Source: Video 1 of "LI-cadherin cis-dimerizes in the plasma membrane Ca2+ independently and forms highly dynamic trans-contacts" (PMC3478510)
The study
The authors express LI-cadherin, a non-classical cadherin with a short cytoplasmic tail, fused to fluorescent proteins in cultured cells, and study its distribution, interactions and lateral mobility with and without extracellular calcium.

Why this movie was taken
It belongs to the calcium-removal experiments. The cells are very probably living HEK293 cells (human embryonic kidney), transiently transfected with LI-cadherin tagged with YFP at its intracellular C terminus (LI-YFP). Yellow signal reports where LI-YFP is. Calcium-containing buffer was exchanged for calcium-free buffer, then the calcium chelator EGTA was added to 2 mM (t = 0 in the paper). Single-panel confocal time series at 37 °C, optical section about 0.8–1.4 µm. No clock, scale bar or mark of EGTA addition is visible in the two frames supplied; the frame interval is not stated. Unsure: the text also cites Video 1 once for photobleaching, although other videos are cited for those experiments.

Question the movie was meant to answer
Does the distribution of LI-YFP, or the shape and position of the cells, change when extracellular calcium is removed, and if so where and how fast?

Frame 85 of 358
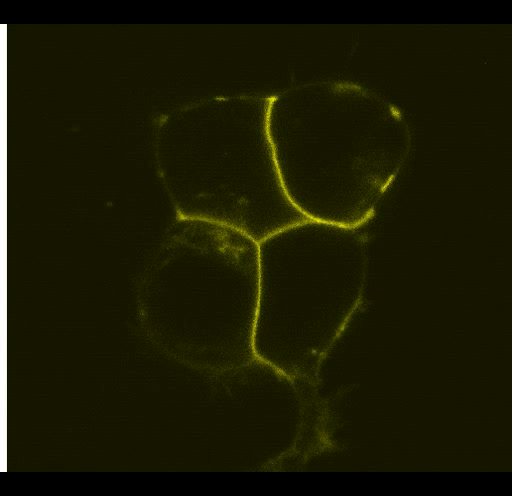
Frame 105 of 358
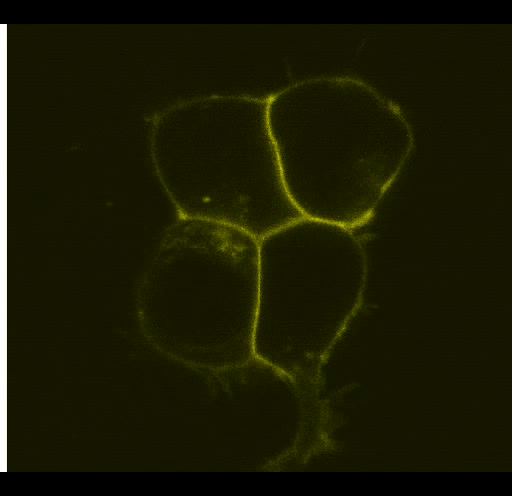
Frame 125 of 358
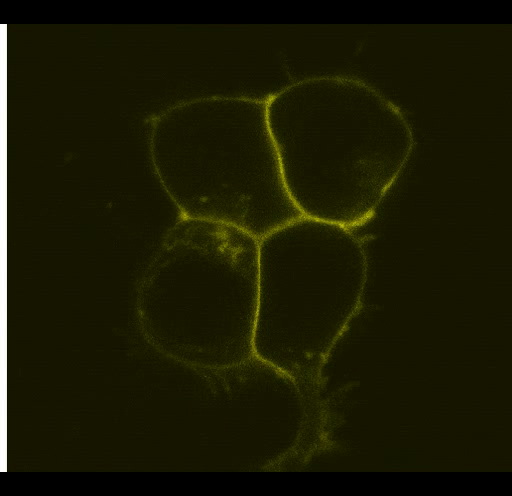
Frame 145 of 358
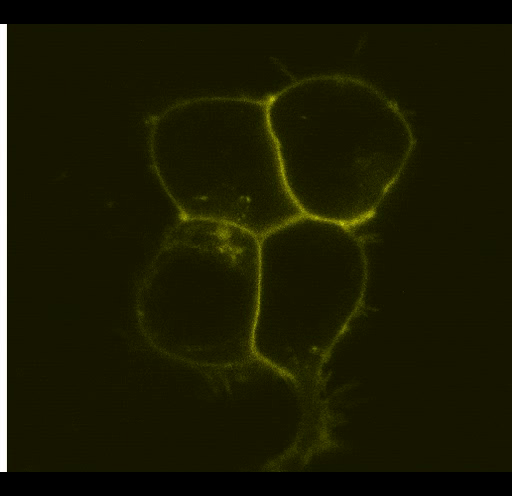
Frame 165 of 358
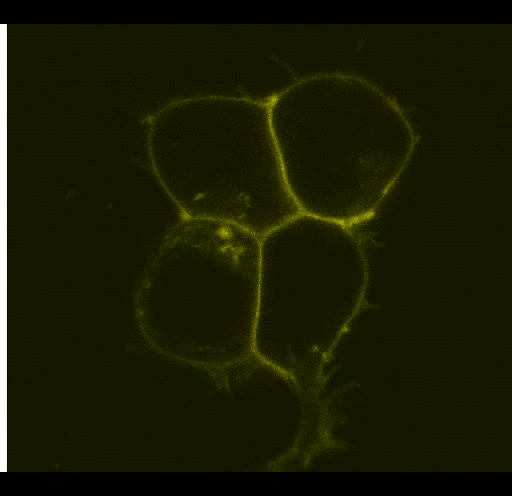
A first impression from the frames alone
Free-edge LI-YFP patches vanish almost in one scan, while the contacts of the same cells drain over many scans. Seen: most free-edge patches on the upper cells are sharp at frame 85 and largely replaced by an even line at frame 92. My notes put the borders at about 83% of their start at frame 105, 66% at 165, 58% at 225 and 50% at the end. The two pools share one cell, one bath and one protein, so the contrast stands without a clock. Inference: free lateral diffusion over patch-sized distances is probably not what limits contact loss. Slower steps could be release from trans bonds, restricted exit from the contact, or slow loss of calcium from the cleft. If the patches are cis assemblies, they would be more calcium-labile than trans-bound LI-YFP. Patches that were folds or contacts tilting out of the section would give the same contrast.

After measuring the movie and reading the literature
Upper-cell edge patches fade slightly before large contacts
When calcium is stripped away, 5 of 5 bright patches on the outer edges of two cells lose more of their excess adhesion protein in the first 8-second scan than the 4 contact segments bordering those cells, but none vanishes in one scan, 2 of 2 patches on a lower cell show no clear head start, and the cause is untested.

LI-cadherin gathers where cells touch; in this movie it also forms bright patches on outer edges. The reader saw patches vanish almost in one scan while contacts drained slowly, and inferred that diffusion does not limit contact loss.

The test that would settle the cause, a membrane dye or z-stack with raw timing, cannot be run. Three measurements also speak against the strong claim. None of 7 patches is gone in one scan; 42-71% of their excess remains. Two of two patches on the lower-right cell show no head start over its contact. Fitted decay rates of patches and contacts overlap.

A modest head start survives. The 358 frames contain 24 scans about 8 s apart, with EGTA at scan 6 according to Fig. 3C. In the first scan afterwards, 5 of 5 upper-cell patches keep 0.42-0.62 of their excess and 4 upper contact segments 0.68-0.81. By about 24 s the group medians are alike. This is one cell group and one EGTA addition. Patches seem to vanish because their peaks fall while the bare membrane beside them brightens by 31-43%. Bleaching is negligible. Video 2 repeats the first-scan contrast: 4 of 4 spots keep 0.66-0.74, 5 of 5 contacts 0.76-0.93; the next scan overlaps. Videos 3 and 4 cannot test it.

The cause is untested. With the paper's diffusion coefficients, free diffusion alone would leave 0.42-0.88 in contacts of the measured lengths, which spans the observed 0.62-0.81. Diffusion is therefore sufficient for contact loss, and the reader's inference does not follow. Small pools should then empty sooner. But the same model predicts only 0.10-0.42 left in patches, and 7 of 7 keep more; nor does size correlate significantly within patches or within contacts. Size and diffusion are thus my best but incomplete explanation, at 45%.

A change of shape or focus is the main rival, at 30%. Upper outlines move in that same scan, patches that move more tend to keep less, and the two lower patches, which hardly move, have no clear head start. One patch (P3) hardly moves yet still leads the upper contacts. Patches may also be contacts with unlabelled neighbours, since Fig. 3A shows other cells against the cluster. Calcium-labile cis assemblies are unlikely: FRET shows cis dimers survive EGTA, and the hint for them, fading before EGTA, rests mainly on 1 patch of 7.

Fig. 3A of the source paper shows these patches, but no figure plots them. What is new is a one-scan lead on two cells; interest is low.

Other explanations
1. Shape or focus change as the main cause of the head start, about 30%. For: outlines move in the same scan; patches that shift more keep less (rho -0.68, p = 0.09 at 8 s; -0.75, p = 0.05 at 24 s); the 2 lower patches hardly move (0.4-0.7 px) and show no clear head start. Against: P3 moves only 0.6 px, as in the scan before, and still keeps 0.62, below all 4 upper contacts; bare edges gain smoothly. Not testable without a dye or z-stack.
2. Patches are small trans contacts with dim or unlabelled cells or own protrusions, more exposed to EGTA or weaker, about 15% as the cause. For: the interference overlay in Fig. 3A shows other cells against the cluster on the right and lower left. Against: no LI-YFP partner is visible there.
3. Calcium-labile cis assemblies, about 4%. For: P1 fades before EGTA in nominally calcium-free buffer while contacts hold. Against: that is mainly 1 of 7 patches (P7 dips in scan 6, but so does C_low, when EGTA may already have arrived); FRET shows cis dimers survive EGTA.
4. Slow calcium loss from the cleft, about 3%. Against: contacts already fall in the first scan. Onset is resolved only to about one scan.
5. Analysis or mixed causes, about 3%: brightness and contrast of the encoded movie are unknown, though the contact curve resembles Fig. 3C.

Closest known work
Nearest: PMC3478510 (source, opened). Same cells, same release after EGTA, D inside and outside contacts. Left as new: only that edge patches on these two cells lead the contacts by one scan. 
PMC3847041 (passages opened): N-cadherin junction disassembly after BAPTA, imaged every 5 min, cis and trans mutants; no free-edge pool in the passages read. 
PMC4728362 (passages opened): adhesive and non-adhesive E-cadherin pools by FRAP; no chelation comparison in the passages read. 
PMC8427231 (passages opened): LI-cadherin EC1-4 crystal, trans homodimer, no cis packing seen. 
PMC10024700 (passages opened): cadherin-23 lateral clusters without specific cis dimers; precedent for clustering, different cadherin.

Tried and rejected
Separate fast rate for patches: not found. Size effect inside each group: no significant correlation. Instant free diffusion for patches: predicts more loss than seen in 7 of 7. Bleaching: negligible. Integration width: no effect on the 8 s contrast. One faint side spot (P6) was left out of the seven because it had no stable excess before EGTA (0.02 rising to 1.00); it then fell to 0.41 at 8 s and rose again later. Later scans on fixed paths are less reliable because outlines move out of the window.

